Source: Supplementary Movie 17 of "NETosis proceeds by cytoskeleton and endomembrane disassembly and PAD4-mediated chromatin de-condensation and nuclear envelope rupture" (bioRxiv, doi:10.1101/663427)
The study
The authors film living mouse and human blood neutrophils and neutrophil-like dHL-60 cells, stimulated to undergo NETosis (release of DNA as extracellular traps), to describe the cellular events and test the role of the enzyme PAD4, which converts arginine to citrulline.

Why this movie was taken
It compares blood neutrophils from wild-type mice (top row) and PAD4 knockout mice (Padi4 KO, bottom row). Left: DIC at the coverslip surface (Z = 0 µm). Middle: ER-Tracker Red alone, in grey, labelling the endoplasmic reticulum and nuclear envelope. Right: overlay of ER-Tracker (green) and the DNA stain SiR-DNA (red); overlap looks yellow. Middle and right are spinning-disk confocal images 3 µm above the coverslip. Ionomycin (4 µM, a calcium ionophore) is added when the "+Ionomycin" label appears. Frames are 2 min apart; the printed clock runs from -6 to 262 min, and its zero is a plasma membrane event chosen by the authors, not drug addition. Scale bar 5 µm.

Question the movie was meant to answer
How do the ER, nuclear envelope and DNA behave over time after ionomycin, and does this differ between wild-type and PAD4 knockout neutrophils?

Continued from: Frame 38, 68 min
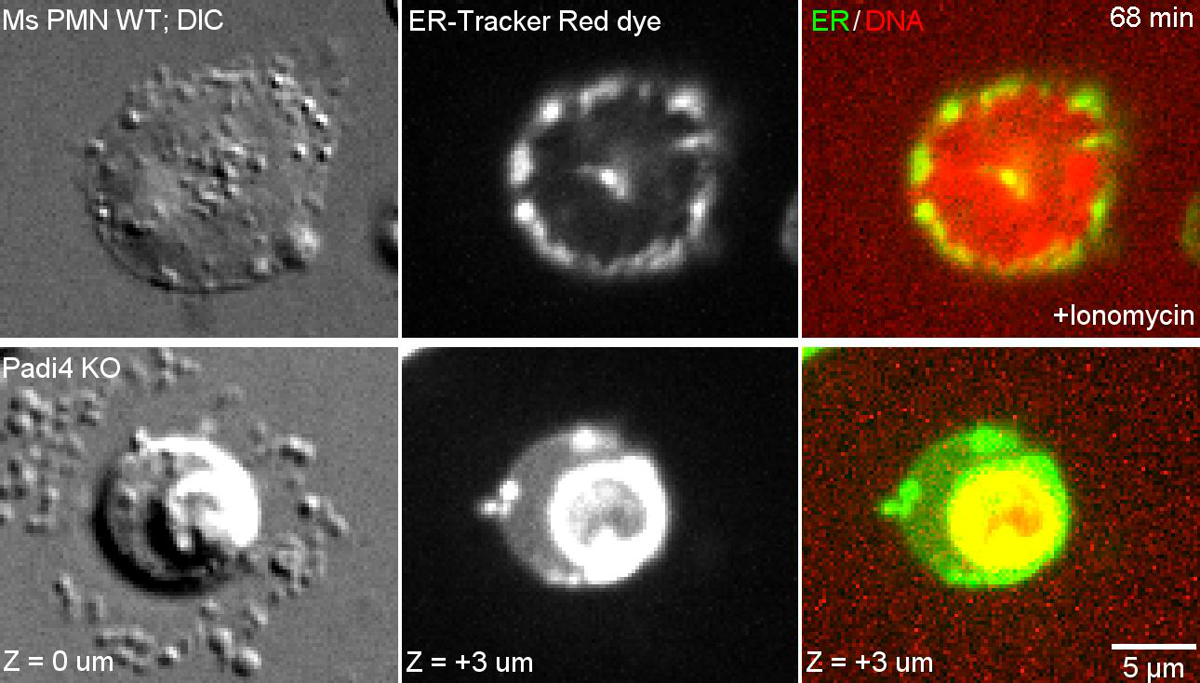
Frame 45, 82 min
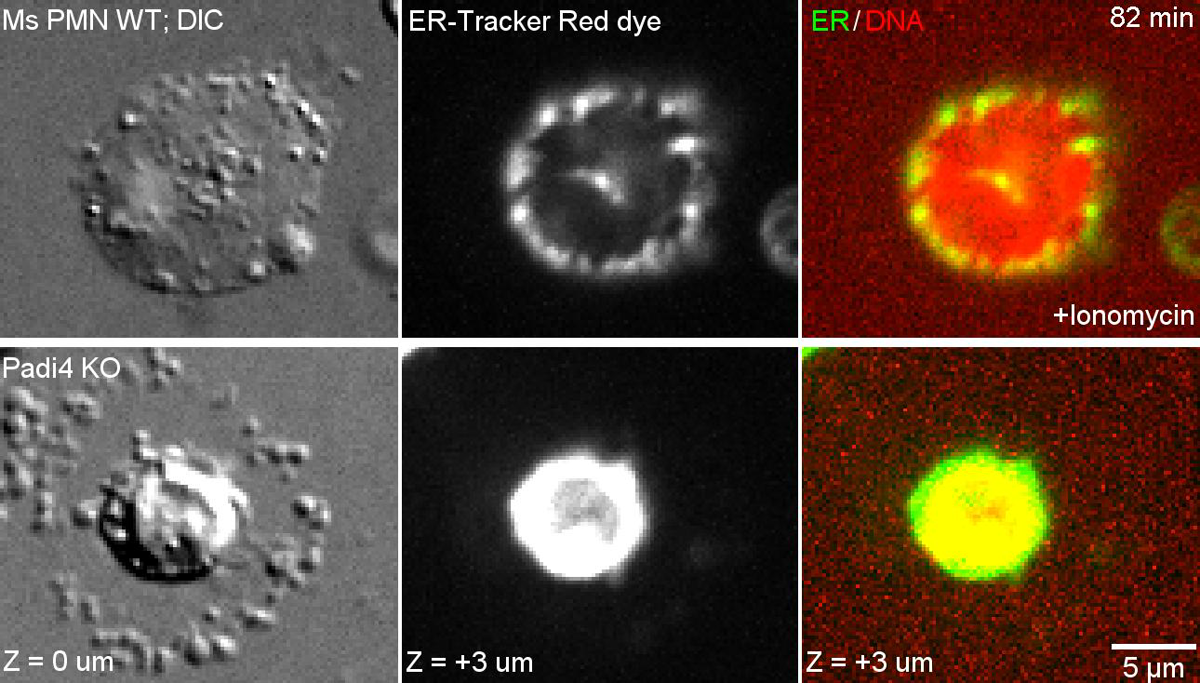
The knockout neutrophil abruptly loses its peripheral cytoplasm between 68 and 70 min, shrinking from about 10 to 9 µm across. The crescent of diffuse ER signal vanishes and its smooth, domed DIC outline becomes smaller and rough. Plasma membrane rupture and leakage of loose contents would explain this speed; retraction of a large bleb or rapid osmotic shrinkage could also do so. An ER-bright body sits detached at 72 min and is gone by 74 min, perhaps a fragment drifting away.

Afterward, the rest of the knockout shrinks gradually to about 8 µm. ER now packs tightly around the nucleus, making its shell thicker, while the wedge beside the ER-poor pocket persists. The DNA signal widens once, from about 6.6 to 7.1 µm, as the cytoplasm disappears, as if the nucleus flattens or relaxes slightly when its surroundings collapse. It then stays compact, so losing the cytoplasm is not enough to release chromatin here; saturation hides small envelope breaks.

In the wild-type cell, expansion remains arrested at about 11 µm, suggesting resistance from the residual cell periphery, but DNA continues to brighten. One ER body in the ring enlarges by 72 min and nearby ER draws slightly inward, so membrane remnants are still rearranging. No DNA visibly escapes from either cell.

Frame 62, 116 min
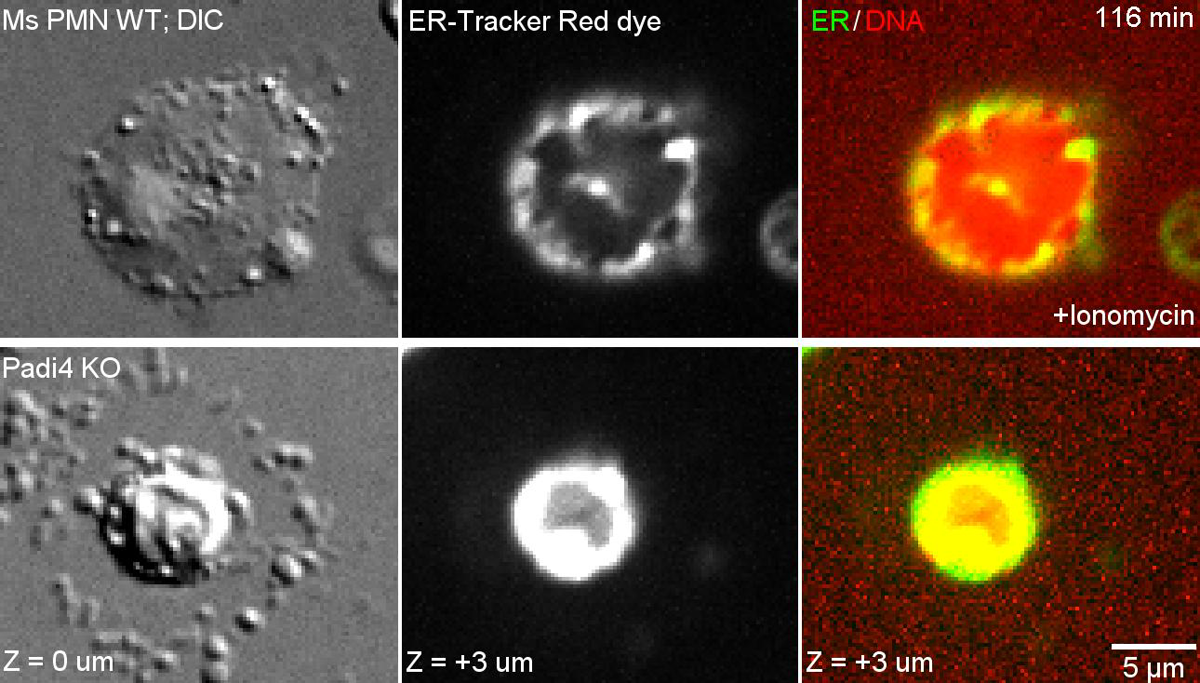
The wild-type neutrophil is in a slow holding phase: its freed chromatin still fills the cell interior but does not expand, staying at or just below 11 µm across inside the ER-lined periphery. Its DNA signal brightens further until about 100 min and then levels off near saturation, so chromatin opening or dye uptake may be ending. Some ER beads appear to coalesce into broader patches. One edge body enlarges by about 94 min and persists, which could reflect membrane fusion or simple aggregation. Part of the ring's beaded-to-continuous change reverses at 104 min, so it probably includes small focal shifts. The central ER streak persists, as expected if decondensed chromatin traps membrane fragments like a gel. DNA does not visibly cross the cell edge.

The knockout continues compacting, from about 8 to 7.4 µm, with most of the loss by about 94 min. Its ER shell contracts around a clearer, C-shaped, ER-poor pocket that still curves around the ER-bright wedge, while saturated DNA signal covers the whole rounded body and so cannot show the chromatin's own shape. The persistent wedge suggests a nucleus that is condensed and incompletely rounded, not about to rupture. Dye fading could also sharpen this pocket. A simple delay becomes less convincing, but one cell cannot establish a PAD4 requirement.

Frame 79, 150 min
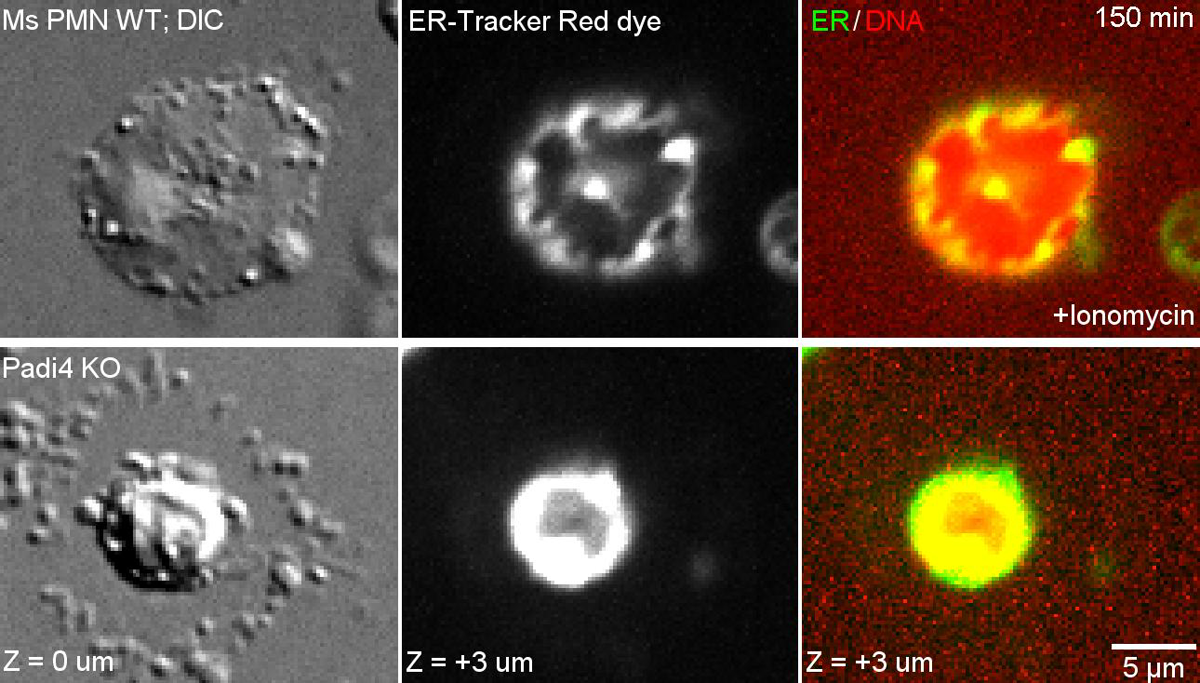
Both neutrophils are now close to standstill, with only the wild-type's membrane remnants still rearranging slowly. Its chromatin stays about 11 µm across inside the ER-lined periphery, over 100 min after nuclear rupture. The plasma membrane or residual cortex may therefore still confine it, or decondensation may have run its course; no DNA visibly crosses the edge.

Within the chromatin, the wild-type's central ER streak gradually draws into a rounder, brighter spot with only a faint tail. Membrane fragments probably round up or fuse as the stretching that drew them out eases, although a slight focal shift could contribute. At one edge, an ER strand separates more clearly from the outer ring around a small ER-poor gap, so the ring is uneven aggregated membrane rather than a re-formed envelope.

The knockout's compaction has stopped at roughly 7.4 µm, with its ER shell, wedge and curved ER-poor pocket retained. This plateau argues further against a slow approach to rupture, but remains one cell.

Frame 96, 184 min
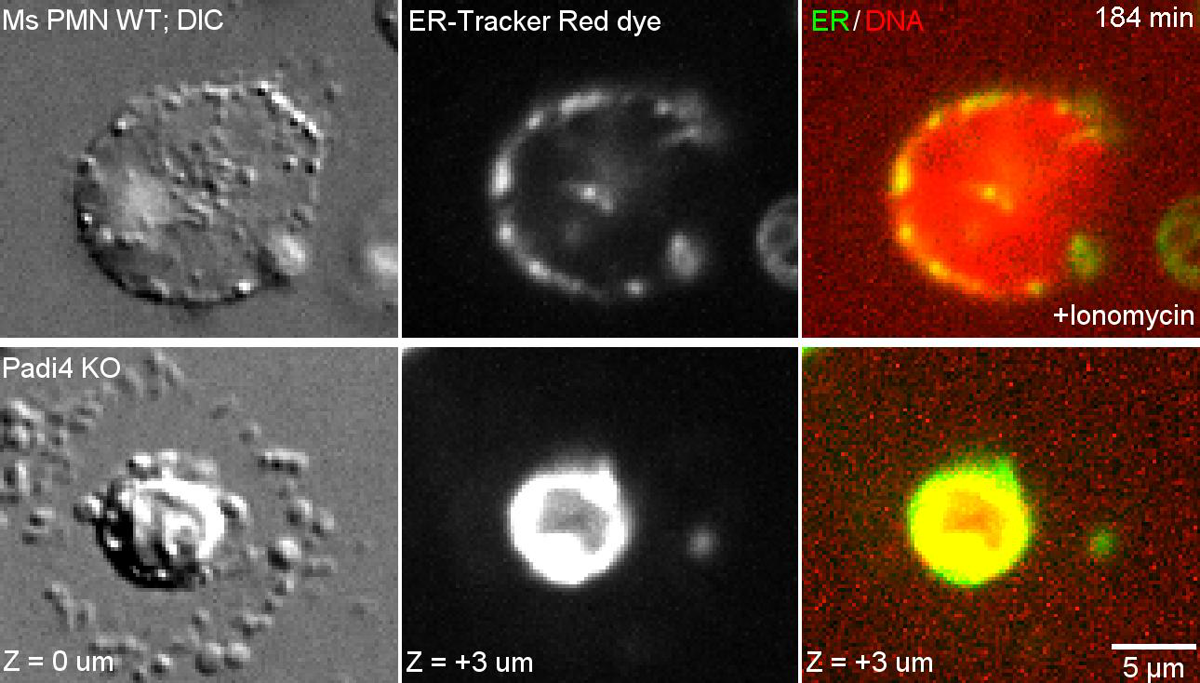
The wild-type neutrophil breaks its long standstill in a single 2-min step: between 178 and 180 min, its chromatin widens from about 11 to 12 µm and the surrounding ER moves outward with it. The beaded ER ring becomes a thin, broken arc with a wide gap on one side, the large ER body there disappears from this plane, and DNA near the gap dims and softens at its edge. The residual cortex or plasma membrane probably gave way on that side, letting compressed chromatin spread or slump; water entry through a leaky membrane would also swell it. My suggestion that decondensation had run its course now looks less likely. The central ER spot becomes a dimmer streak, consistent with renewed stretching.

A round body lying beside the cell looks the same before and after, which argues against a focal jump and for a change in this cell. The DIC footprint at the glass stays nearly constant, however, so the widening mainly brings the upper cell out toward a base that was already broad. DNA does not pass beyond that footprint, so this could be an early breach but is not proven extracellular release.

The knockout still holds its compact DNA inside an ER shell about 7.4 µm across, so it shows no comparable late expansion.

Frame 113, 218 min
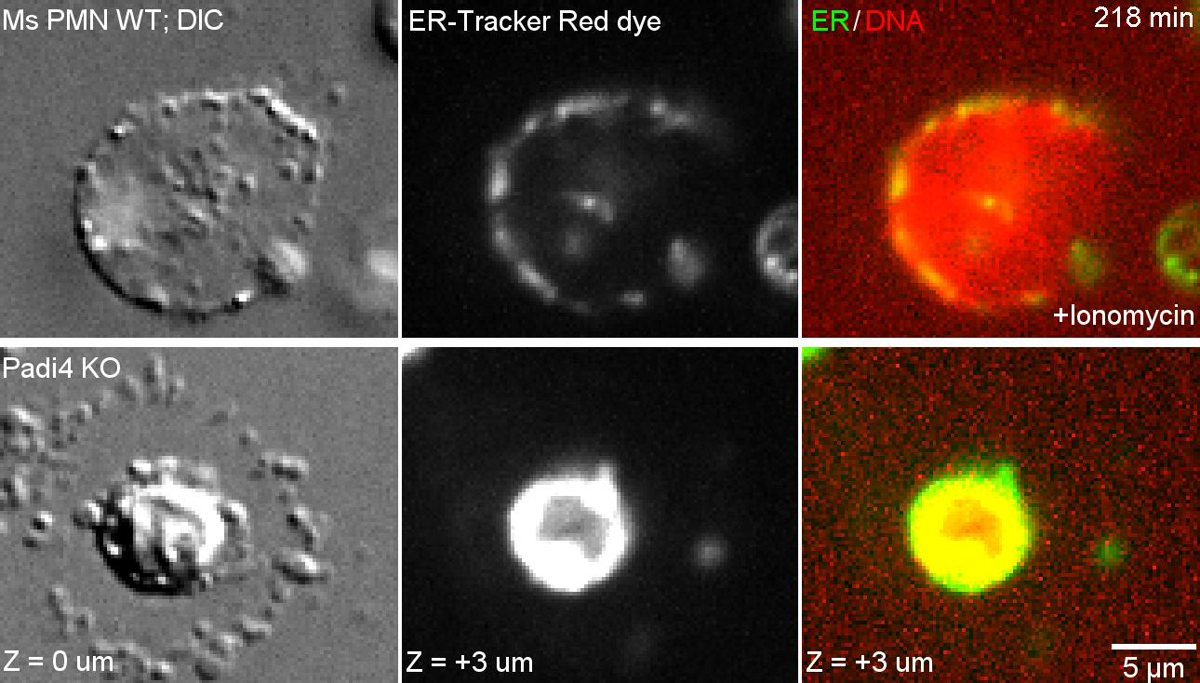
The wild-type neutrophil settles into a second holding phase: the abrupt widening at 180 min does not continue, and its chromatin stays slightly above 12 µm across within a broken arc of ER. Chromatin probably spread until its stress relaxed or the remaining periphery held it again.

The side without ER continues to change slowly. The gap persists without resealing, the last ER strand beside it fades, and DNA near the gap dims by about a quarter while DNA on the opposite side changes little. Bleaching alone would not be so one-sided, so chromatin there is probably thinning as it spreads or sinks out of this plane. Loss to the medium is possible, but no DNA signal appears beyond the footprint on the glass, so extracellular release is still unproven. The central ER streak stays nearly in place, as expected for membrane caught in a chromatin gel. A second ER spot beside it brightens and fades, probably moving slightly through the plane. The rest of the arc dims a little, which may be dye loss or bleaching.

The knockout's compact DNA, ER shell and wedge remain unchanged at about 7.4 µm, so its arrested state looks stable.

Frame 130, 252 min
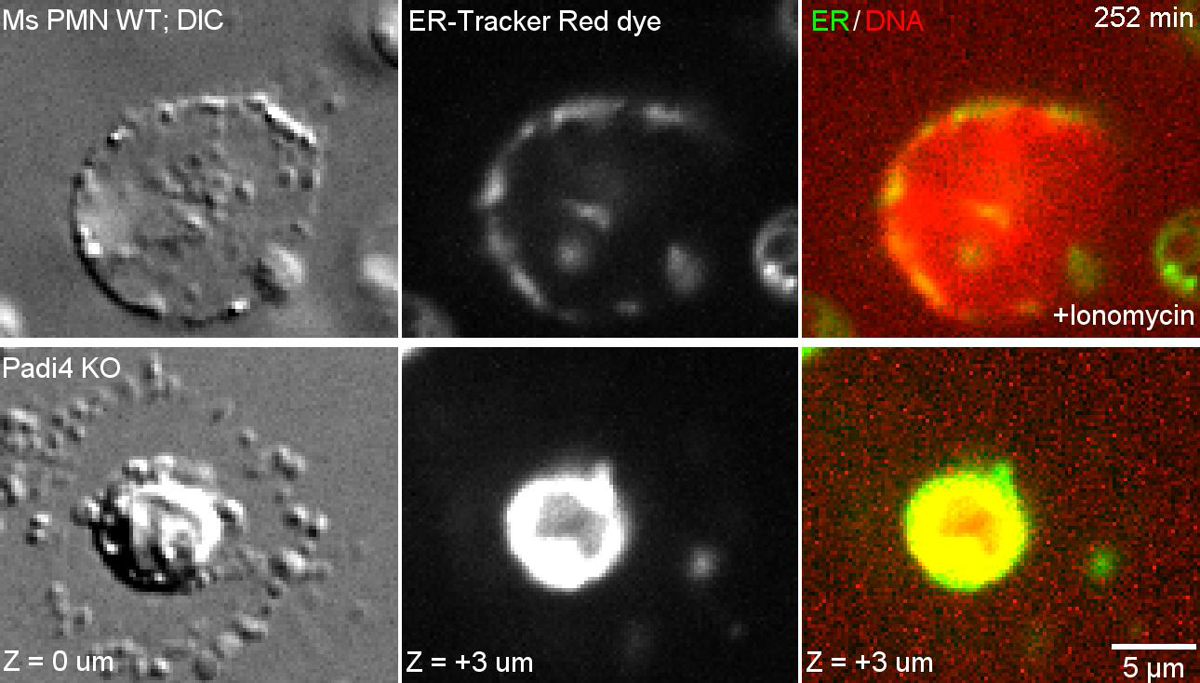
Both neutrophils are now essentially static, each apparently having reached a mechanical endpoint. The wild-type chromatin stays near 12.5 µm across inside the same broken ER arc, and small shifts in its edge are mostly explained by the whole field drifting. With almost no further swelling, the decondensed chromatin has probably either relaxed or is still held by the remaining cell periphery. The ER-poor gap neither reseals nor lets DNA stream past the footprint at the glass, and the thinned DNA beside it stays faint, so extracellular release remains unproven.

The second ER spot within the chromatin becomes a clear round body by 224–230 min and then persists, dimming slightly, so it is a lasting trapped remnant rather than the briefly visible spot I described. Round, ER-Tracker-positive bodies about 4–5 µm wide, some with a central dimple in DIC and none with evident DNA, float past without attaching or visibly disturbing the chromatin; they are probably red blood cells left in the preparation.

The knockout still keeps its compact DNA, ER shell and wedge at about 7.4 µm, further weakening the idea of a slow approach to rupture, though only in this cell.

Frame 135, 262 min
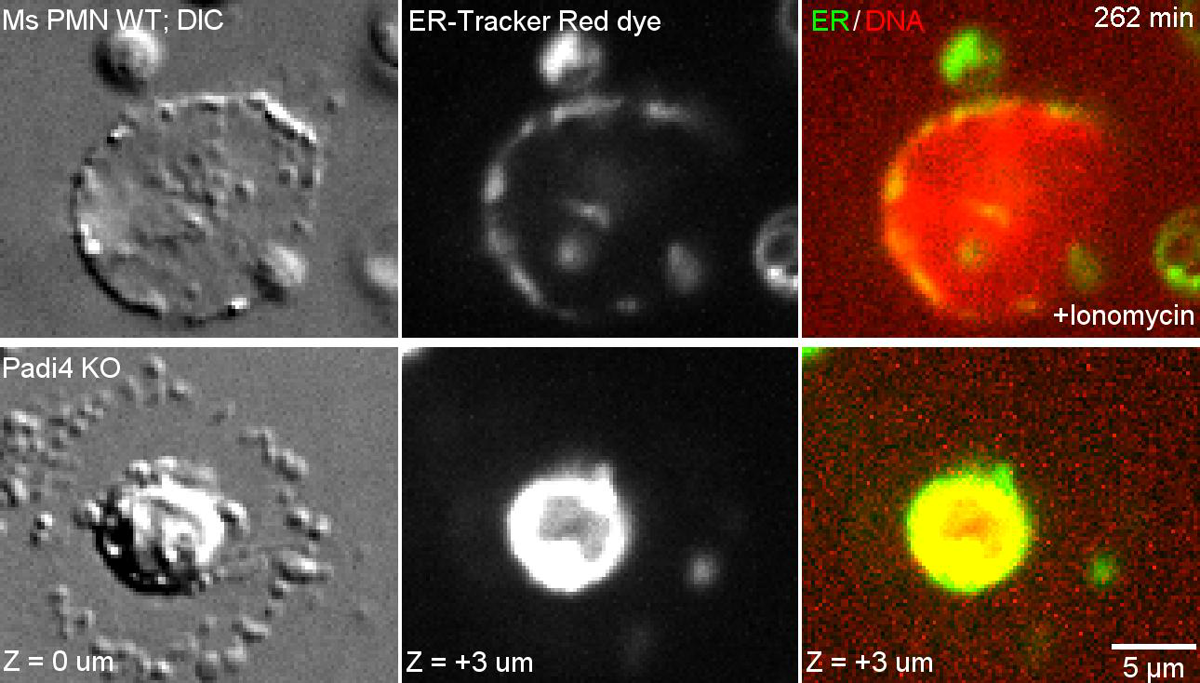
Both neutrophils stay at their endpoints through the end of the movie. In the wild-type cell, the chromatin still fills about 12 to 12.5 µm within the same broken ER arc, and the gap neither reseals nor lets DNA stream beyond the footprint at the glass. This movie therefore shows nuclear rupture and chromatin expansion, but not clear extracellular release. The round ER remnant trapped in the chromatin brightens and briefly shows a rim at 260 min, then blurs again, so it is probably a hollow vesicle seen at varying focus; the dimming I noted earlier need not be dye loss.

More round bodies drift past, about 3.5 to 4.5 µm wide, with ER-Tracker-rich rims and no evident DNA. Their size, dimpled shape and lack of DNA again fit red blood cells better than membrane shed by the neutrophil.

The knockout keeps its compact DNA inside the roughly 7.4 µm ER shell. In this pair, ER vesiculation and partial nuclear rounding occur without PAD4, whereas nuclear rupture and chromatin expansion occur only with it; one cell per genotype cannot prove the requirement.

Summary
In neutrophils, the ER and nuclear envelope separate chromatin from the cytoplasm; ionomycin raises calcium, which can activate PAD4 to loosen chromatin and also acts on the cortex and membranes.

Ionomycin was on by -2 min. Both cells rounded, then shed plasma-membrane vesicles by 0 min. The wild-type ER broke into vesicles by 2 min, and its folded nucleus became a sphere by 8 min. This sphere contracted to about 7.0 µm, slowly regrew to 7.7 µm and held its DNA until 44 min. By 46 min the envelope rim had gone and chromatin was almost 11 µm across, with ER remnants pushed to the periphery. The DNA then brightened at nearly constant size. Between 178 and 180 min it abruptly widened again, to about 12 µm, as one side of the ER ring opened; DNA thinned on that side.

The knockout began ER breakup and nuclear rounding later and rounded incompletely, and its nucleus shrank to about 6.6 µm by 68 min. Its loose cytoplasmic ER became diffuse by about 60 min, and its peripheral cytoplasm vanished between 68 and 70 min. The remainder compacted to about 7.4 µm and stayed closed through 262 min.

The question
Partly answered. In wild-type, ER vesiculation (0–2 min) and nuclear rounding (2–8 min) precede envelope rupture and chromatin expansion (44–46 min), as the frames at 8 and 68 min show. In the knockout, ER breakup is slower and partial, the nucleus rounds incompletely (18–32 min), and DNA stays compact inside an ER shell with an ER-bright wedge (68, 150 and 262 min). The clear difference is therefore rupture and chromatin expansion; earlier steps do not strictly need PAD4. Another pair filmed in this study agrees: its knockout keeps a lobed, compact nucleus to 234 min, while the wild-type chromatin has spread by about 32 min. However, each movie shows one cell per genotype, saturated ER-Tracker and DNA signals hide small envelope breaks and the knockout chromatin's shape, and DNA does not clearly leave the wild-type footprint, so this movie cannot test extracellular release.

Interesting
First, before rupture the wild-type nucleus slowly enlarges (7.0 to 7.7 µm, 18–44 min), whereas the knockout nucleus shrinks (about 7.7 to 6.6 µm, 20–68 min). PAD4 may generate the swelling that finally breaks a weakening envelope; chromatin swelling is the proposed driving force in PMA-treated human neutrophils [PMC6138659]. Fairly confident in the trends in this plane, less in the cause. Volume and live lamin imaging, with lamins stabilised or depleted, would test this.

Second, the knockout abruptly loses peripheral cytoplasm at 68–70 min, yet its nucleus stays compact. Plasma membrane failure may be separable from nuclear rupture, or PAD4 loss may divert the cell to another death route. Confident in the event, unsure whether the membrane ruptured rather than a bleb retracting. An impermeant DNA dye and a plasma membrane marker in many cells would decide.

Third, wild-type chromatin stalls for over 100 min, then widens within 2 min as one side of its ER ring opens. A residual cortex may restrain the chromatin until it yields. Confident that the cell changed, since a body beside it did not, but unsure what yielded; z-stacks, cortical markers and local laser cutting would test it.

